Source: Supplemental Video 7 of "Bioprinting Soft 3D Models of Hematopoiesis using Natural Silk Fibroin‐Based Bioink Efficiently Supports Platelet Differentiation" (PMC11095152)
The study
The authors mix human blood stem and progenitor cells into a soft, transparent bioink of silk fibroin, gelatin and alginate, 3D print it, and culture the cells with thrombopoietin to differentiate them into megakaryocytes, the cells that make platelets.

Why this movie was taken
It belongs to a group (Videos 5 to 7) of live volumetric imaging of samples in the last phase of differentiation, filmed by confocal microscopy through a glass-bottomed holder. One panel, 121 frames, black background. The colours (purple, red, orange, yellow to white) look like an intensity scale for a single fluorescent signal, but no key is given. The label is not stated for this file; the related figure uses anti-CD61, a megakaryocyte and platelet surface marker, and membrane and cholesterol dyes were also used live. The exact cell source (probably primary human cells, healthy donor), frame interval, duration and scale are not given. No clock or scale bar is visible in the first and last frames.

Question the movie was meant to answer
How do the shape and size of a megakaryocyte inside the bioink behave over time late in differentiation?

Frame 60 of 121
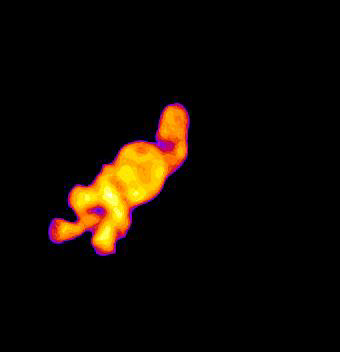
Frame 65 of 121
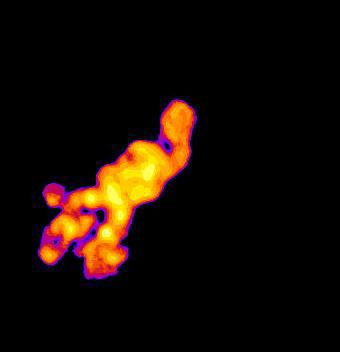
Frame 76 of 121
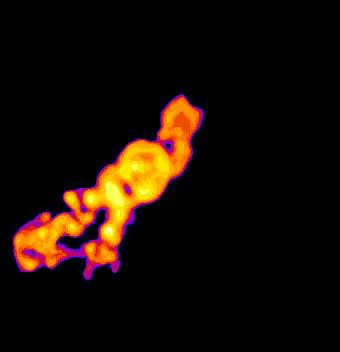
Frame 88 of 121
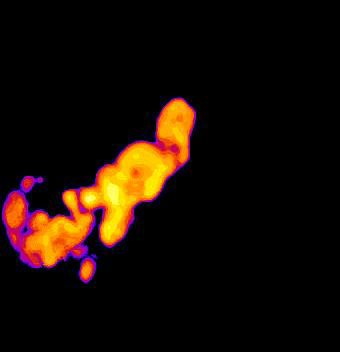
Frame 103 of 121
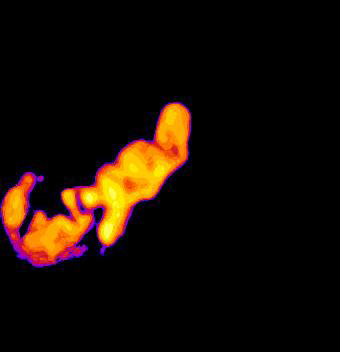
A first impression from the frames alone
The blinking oval lies where a severed process had its spike, so it may be a cell piece left behind in the gel. Seen: the oval visible at 88 to 93 and 100 lies at nearly the same place, and with the same elongated orientation, as the lasting spike on the ragged process end at 69 to 79. That ragged end disappears from the finger by 83. Small specks lie between the finger's tip and the oval at 93 and 100, and the finger later bears a small spike at its end (103 onward). Inference: the spike's tip may have stayed anchored to the gel when the rest of the end withdrew or joined the mass, leaving a tethered fragment. This gives the oval a likely origin that the notes lack. It could be a platelet-sized precursor, a retraction-fibre remnant or a migrasome-like body. Identity is unknown, and there is no scale to judge its size.

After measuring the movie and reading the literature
Fragment left by a withdrawn megakaryocyte process
In one filmed cell, a small oval that blinks on and off matches a particle that the authors already mark as a released platelet; it lies where a ragged cell process used to be, and its blinking is probably made by the image mask.

A megakaryocyte makes platelets by pushing out processes that break up. In this one cell a ragged process carries spikes in frames 61-80 and is gone by 82. From 88 an isolated oval blinks at almost the same place. The first reader proposed that it is a piece left behind.

Not seen: the break, the depth, any tether, and unmasked data for most frames. So the cause is inferred.

The observation holds. The oval stays near (88, 269) and is on in 8 of 19 frames from 88 to 106. The process had covered 65-90% of its footprint in frames 61-80.

The blinking is probably not biology. Figure 5d shows the same cell unmasked and mirrored. Aligned on landmarks, a particle lies within about 1 px of the oval in panel 5 and about 3 px in panel 6, when the movie shows none. Panel 5 looks like frames 82-86, which would put the particle there before it 'appears' at 88, but I did not fit it to later frames. At 88 the background of an unmasked strip in Video 6 jumps from 11.4 to 19.9, and earlier flips track segmented area (r = 0.92). Those flips changed area by only about 2%, against 13% at 88; the jump at 113 has no background change; and the background is steady while the oval blinks. So scaling may explain the onset at 88, not the rest. Loss of 3D connection to the cell would fit the stated connected-component step but is untested, and the oval can look separate in 2D when it is kept.

Is it a piece of the process? Probably (about 80%). Panel 4 has a spike at the site; panels 1 and 3 show no clear particle, though the site is at the panel edge and panel 3 has a faint speck nearby. All 3 of 3 arrowed particles sit where the process had been, but chance overlap is about one half each, so about 0.13 together, and none lies on a spike tip. Size is about 6-8 by 3-4 micrometres, approximate and inflated by blur, larger than a typical platelet (established knowledge). A platelet precursor would fit; identity is untested.

The paper already reports it: the legend calls arrowed particles platelets released from branching filaments. One cell in Video 5 and Figure S3b releases a lobe. Detaching buds and large protrusions are known in mice. What remains is a positional tie in one cell and a caution that the step at 87-88 in Videos 6 and 7 coincides with a change in image scaling.

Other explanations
1. Pre-existing or drifting platelet or debris at the site: about 15%. For: bystander particles are present from frame 1 in Video 5 and in every Fig 5d panel viewed; chance overlap is about one half per particle, so 3 of 3 by chance is about 0.13; the site is at the panel edge. Against: nothing clear at the site in panels 1 and 3, and three particles are new in panel 5.
2. Pure display artefact with no object: under 2%. Against: a matching particle is in Fig 5d panels 5 and 6.
3. Oval still joined to the cell by a thin strand: about 15%, overlapping with the best explanation. For: specks between finger and oval at 93 and 100, and the mask sometimes includes it. Against: no strand visible in Fig 5d, at low resolution.
4. Migrasome or retraction-fibre body: under 5%. For: a spike disappeared. Against: size, about 8 x 4 micrometres in the blurred mask and roughly 6 x 3 in the figure (approximate, from the 30 micrometre bar). No marker was tested.
5. Different depth from the spike: cannot be tested in a projection.
6. Real blinking (the particle moving in and out of the imaged volume): about 10%. Against: fixed position and full brightness each time.

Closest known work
Nearest: PMC11095152 (source; opened in part, figures viewed): same cell, same particle, arrowed as a released platelet. Left as new: only the positional tie between spike and particle in one cell, and the mask caution.
PMC10572188 (opened, passages): mouse fetal megakaryocytes release buds and proplatelets in vivo. Same: pieces detach. Differs: in vivo, no piece left behind in gel in the passages read.
PMC6211653 (opened, passages): mouse megakaryocytes send large protrusions (over 3 micrometres) that detach. Same: pieces larger than platelets. Differs: into vessels.
PMC8169123 (found, not opened): silk bone-marrow model with platelet biogenesis.
PMC9023195, PMC7617726 (found, not opened): migrasome reviews; a resemblance only.

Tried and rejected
Residual signal under the mask in the off frames: levels 0-21, nothing usable. Spike tips: particle centres lie about 5-12 px from the nearest tip in frames where that tip is found, not on it. Strip background as cause of the blinking within 88-106: rejected, it stays at 19.4-20.0. Strip background as cause of all sudden jumps: rejected, no change at 113. Video 5 as unmasked data for this cell: it shows other cells. Not run: fitting panel 5 to frames 88 onward; measuring the spike's orientation.

